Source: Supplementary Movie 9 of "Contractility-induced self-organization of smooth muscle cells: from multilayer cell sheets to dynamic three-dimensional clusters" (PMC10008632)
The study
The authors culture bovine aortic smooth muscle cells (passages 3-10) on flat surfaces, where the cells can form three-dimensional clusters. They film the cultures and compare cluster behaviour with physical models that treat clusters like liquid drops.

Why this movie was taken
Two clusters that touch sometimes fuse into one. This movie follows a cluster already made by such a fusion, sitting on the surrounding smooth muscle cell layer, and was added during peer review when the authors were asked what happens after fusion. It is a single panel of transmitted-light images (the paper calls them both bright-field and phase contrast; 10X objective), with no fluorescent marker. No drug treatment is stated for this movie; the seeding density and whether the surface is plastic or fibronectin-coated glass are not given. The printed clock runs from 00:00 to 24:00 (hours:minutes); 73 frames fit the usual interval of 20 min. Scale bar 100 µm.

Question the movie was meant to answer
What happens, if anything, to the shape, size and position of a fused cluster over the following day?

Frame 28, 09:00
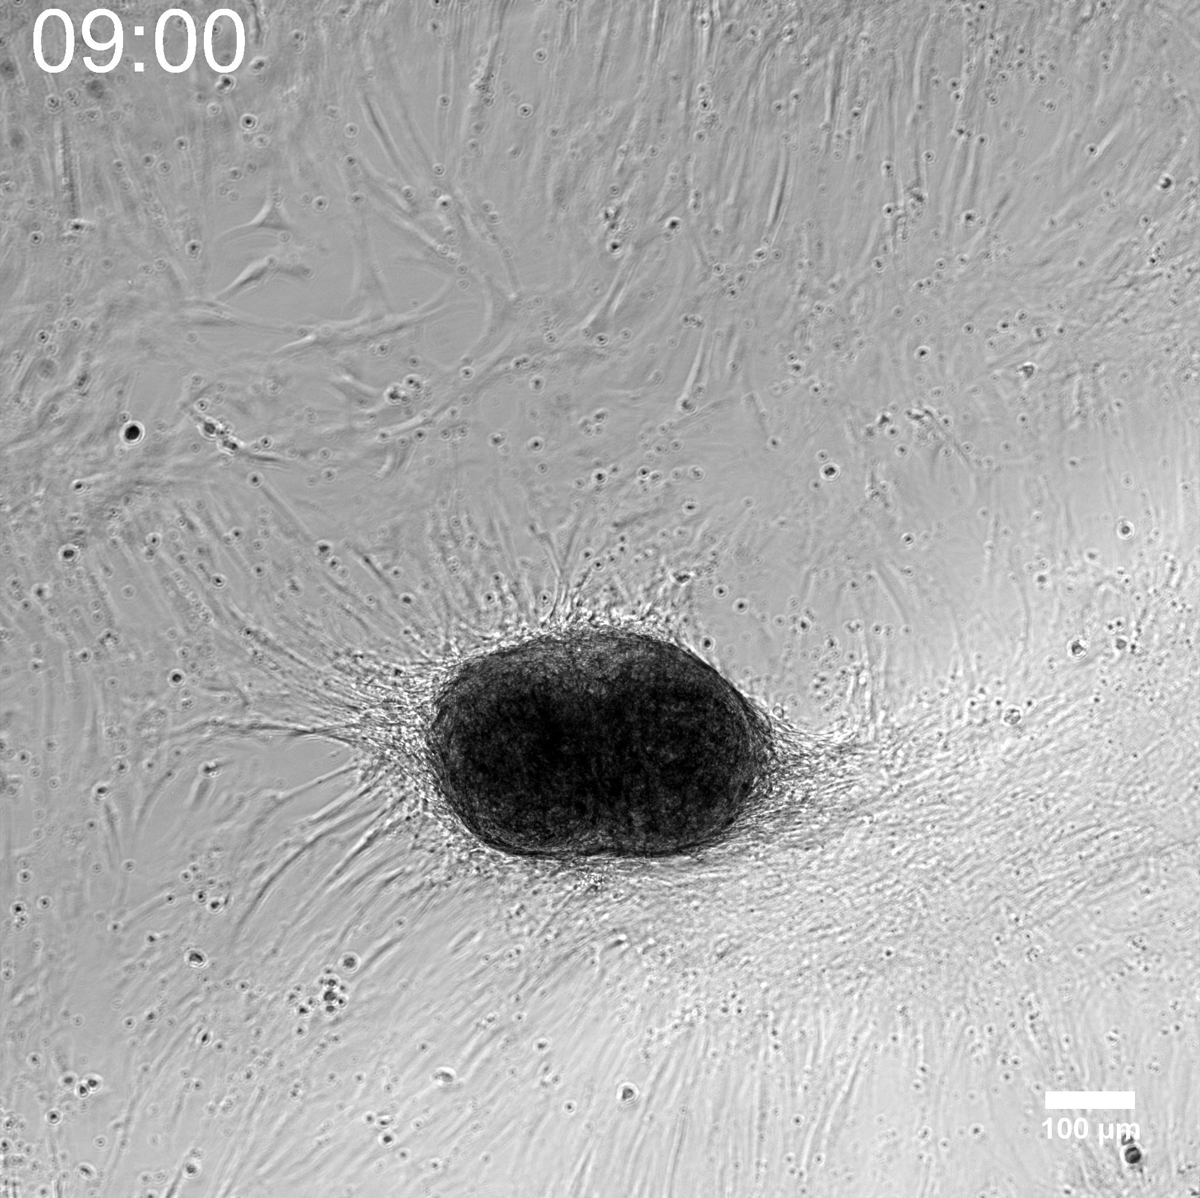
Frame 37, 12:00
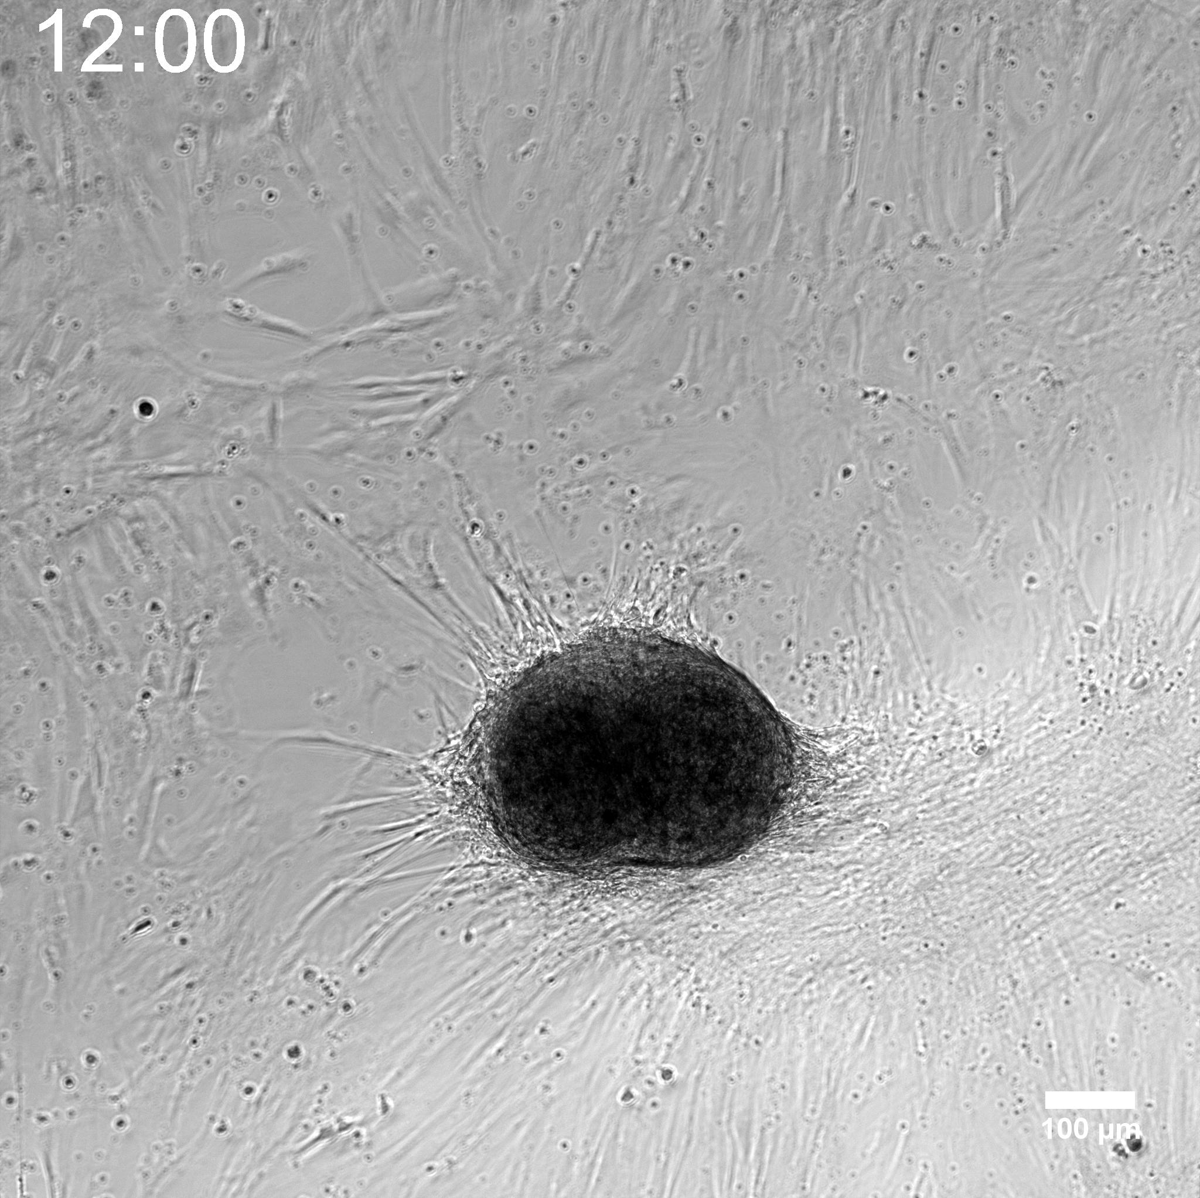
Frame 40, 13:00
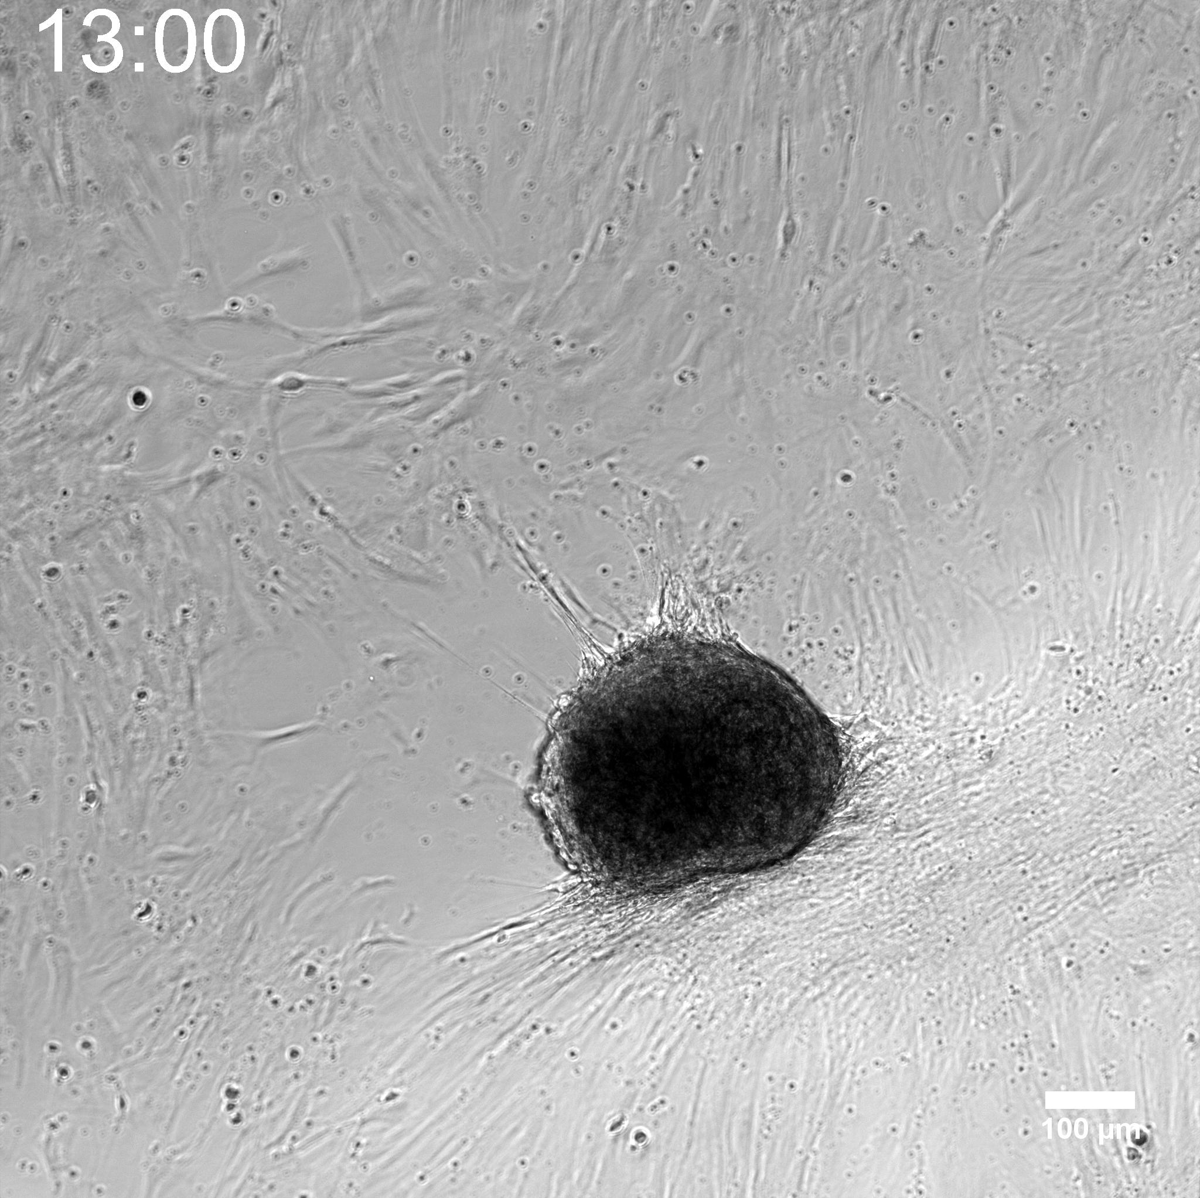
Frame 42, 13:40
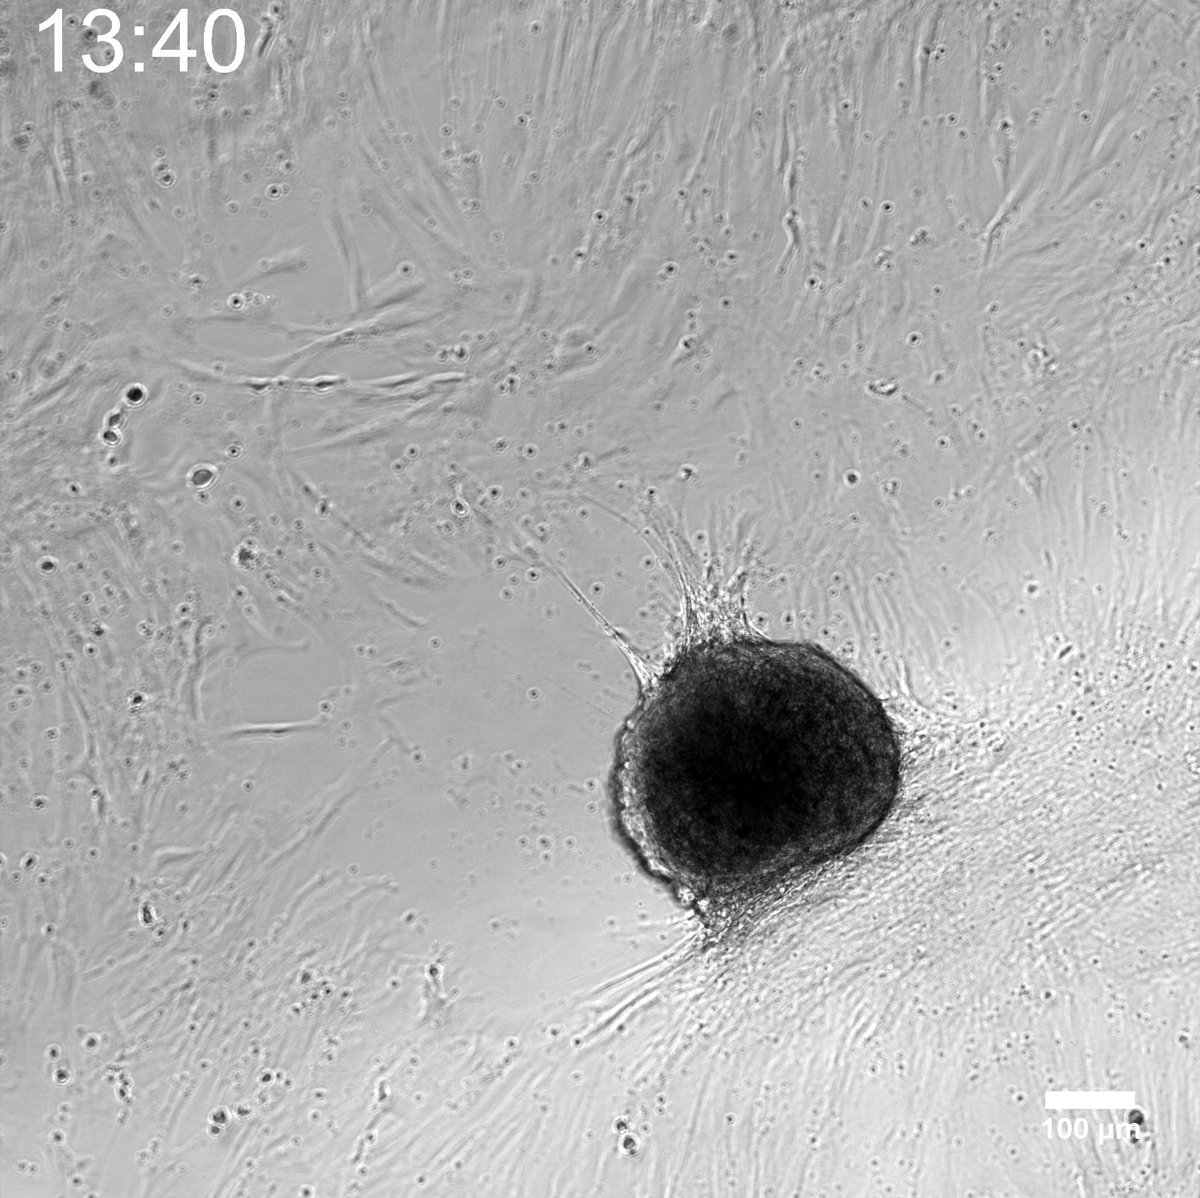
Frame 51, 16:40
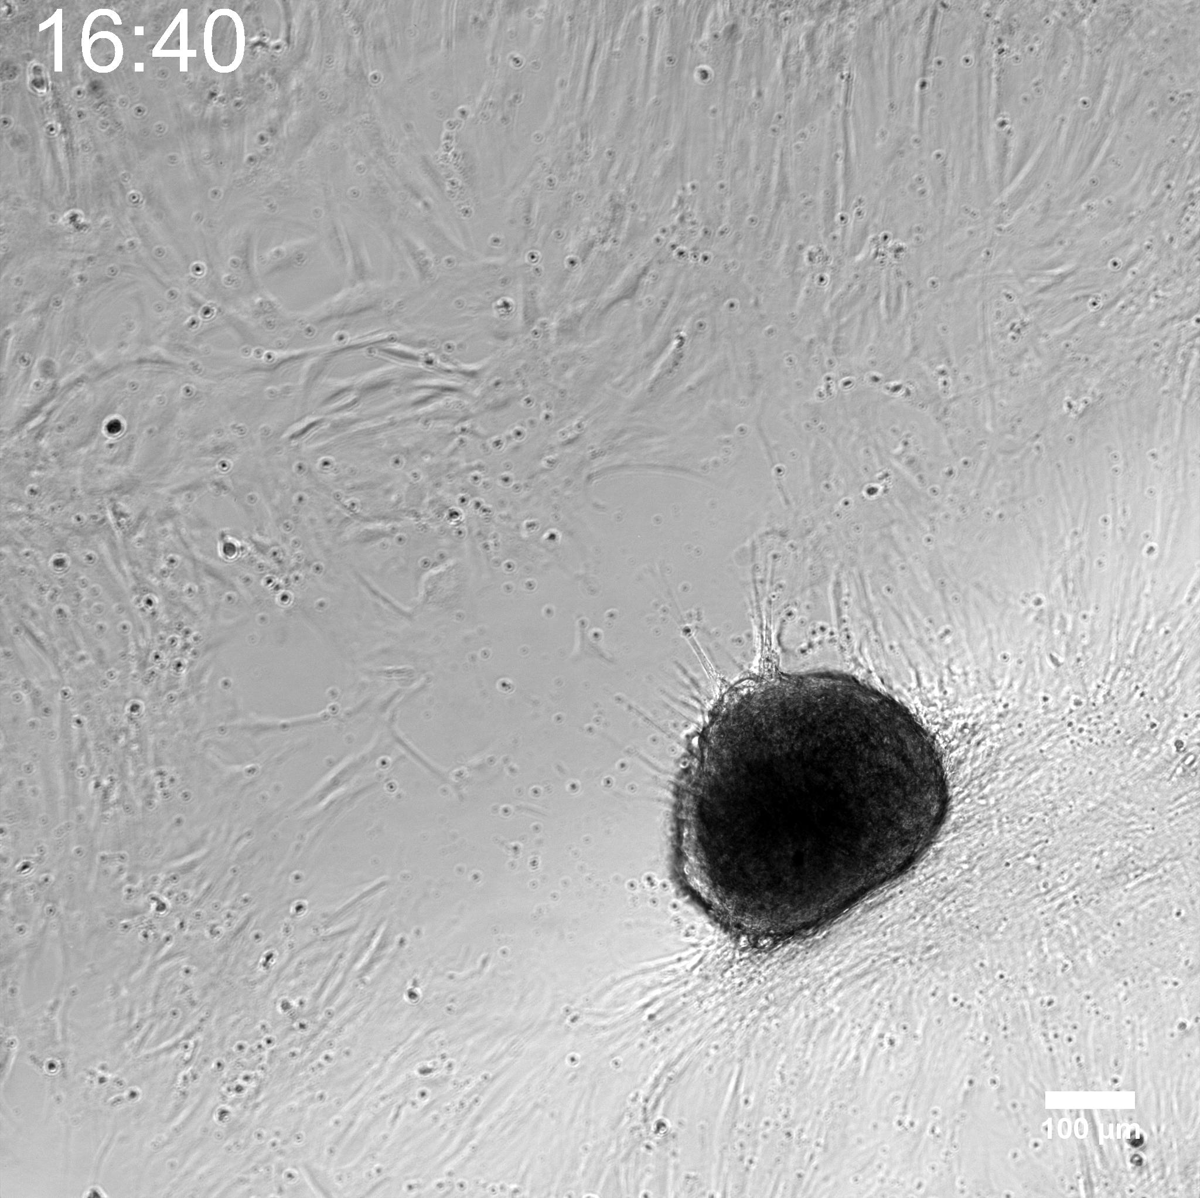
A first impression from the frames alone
The leading end becomes blunt as the cluster speeds up, which fits poorly with towing by one narrow fan. Seen: at rest and in slow creep (00:00 to 10:40) a tapered fan draws out the leading end. During the fastest travel (13:00 to 14:20) that end is broad and smooth with only a small fan, while cone-like strands trail from the smooth flank. A small focused fan is again visible at the leading end once the cluster has nearly stopped (after about 18:00). Inference: a soft body towed by a localised tether should keep or sharpen its taper. Blunting suggests that drive is spread along the underside and flank, that cells crawl, that the tethers shorten into the body, or that the cluster overruns its own fan.

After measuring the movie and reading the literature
Cell cluster's front goes blunt as it lurches
One clump of muscle cells lost its pointed front while lurching forward after its rear strands disappeared, and the cell layer just ahead moved away from it instead of being pulled in; what force drives the lurch is untested.

What drives the lurch is untested: there is no traction map, no strand cutting and no view of the underside.

A fused smooth muscle cell cluster creeps at about 5 µm/h for eleven hours with a tapered fan of strands at its leading end. It then lurches, peaking at 131 µm/h at 13:20. The first reader's observation holds, for one event in one cluster. Tip curvature falls from about 16 to 10 per mm at frames 41-42 and partly recovers, at every threshold tried. Two corrections: the taper persists through the first acceleration, and the fan is shortest after the lurch (13-14 µm, from 50), not at its peak.

The inference is only partly supported. It takes for granted that a towed soft body keeps its taper. But taper depends on two opposing pulls. Here the rear edge moves first (58 against 22 µm/h at frame 35) and rear strands vanish before peak speed. With the opposing pull gone, a front tether can shorten and slacken. Blunting therefore does not refute towing.

Across four lurches in two fields, the rear is faster than the front in three. The exception, Movie 5's first lurch, is nearly rigid and at one stage slightly front-led. The layer within 45-75 µm ahead moves outward in four of four, not towards the cluster as stronger pulling on it would give. In Movie 9 this reaches 115-180 µm (+6.4 µm/h); it is weak there in Movie 7 and absent in Movie 5. Its speed follows front speed frame by frame, so pushing by the body explains it as well as recoil does, and I sought a mirror recoil behind the cluster without finding one. I make no claim of recoil.

Part of the first reading survives. The front advanced about 134 µm over frames 37-43, while the fan shortened by about 30 and the layer moved about 25 at most. The cluster overran the layer, so one narrow fan with a fixed anchor cannot be the whole machinery; distributed drive underneath is not excluded. General rounding-up may also contribute.

The paper already attributes displacement to contractile imbalance, describes detachment of anchoring cells and plots speed spikes for another cluster. Fig. S7a skips this lurch; Figs. 3, 4 and S3 do not show front shape against speed. What remains is a modest kinematic detail. Traction maps under and ahead of the cluster, or cutting rear strands, would decide.

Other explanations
(a) The layer ahead is pushed or dragged by the advancing body, about 0.5 as the main cause of the layer flow (recoil of an unloaded layer about 0.35). For pushing: proportional to front speed, near-field in Movie 5. For recoil: reaches 115-180 µm in Movie 9 and is present from frame 34. Not separable here. (b) Contraction of the dense layer carries near cells and cluster together (the paper's wording), about 0.25 as a contributor. For: motion towards the dense side. Against: flow is largest beside the cluster and only +1.4 µm/h beyond 180 µm. (c) Crawling or distributed underside drive, about 0.2. For: overrunning of the layer; nearly rigid first lurch of Movie 5. Against: the visible layer ahead is not pulled backwards. Traction under the body is invisible, so not excluded. (d) General rounding-up, about 0.35 as a contributor: axes 337x224 to 270x241 px, and the front stays blunter afterwards; the partial reversal of the minimum is not explained by rounding alone. (e) Mask artefact, about 0.05: visible by eye and over four thresholds.

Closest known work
PMC10008632 (source, opened): nearest. Same clusters, force imbalance, anchor detachment, speed spikes. Left as new: loss of front taper (1 event), rear ahead of front (3 of 4 lurches), near layer moving outward (4 of 4). PMC6863396 (opened as passages): fast rear retraction linked to low rear membrane tension in single cells in 3D matrix and durotaxis; shares rear-controlled translocation, differs in scale and mechanism. PMC8867140 and PMC11285874 (abstracts only): pressure-driven bursts from aggregates; flows in spreading aggregates. Ten searches, several off-topic, so absence from print is weakly tested.

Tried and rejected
'Fan smallest at peak speed': rejected, it is smallest after. A simple speed-curvature law: rejected, weak after frame 42. Mirror recoil behind the cluster: sought, mostly inward or near zero, not claimed. Rear-first as universal: rejected by Movie 5's first lurch. Far-reaching outward flow as general: rejected; Movie 5 shows +12/+5/+1.5 in its first lurch, already present in the run-up, and +11.5/-0.1/-7.3 in its second (far-field drift not subtracted there, 1 px is 7 µm/h, so only the near-far gradient is safe). My earlier use of the layer flow as strong evidence for recoil: withdrawn after the frame-by-frame check. Phase correlation failed on a library argument, replaced in a check. In Movie 7 the mask reaches its lower cut-off from about frame 16, so later frames were not used for edges.

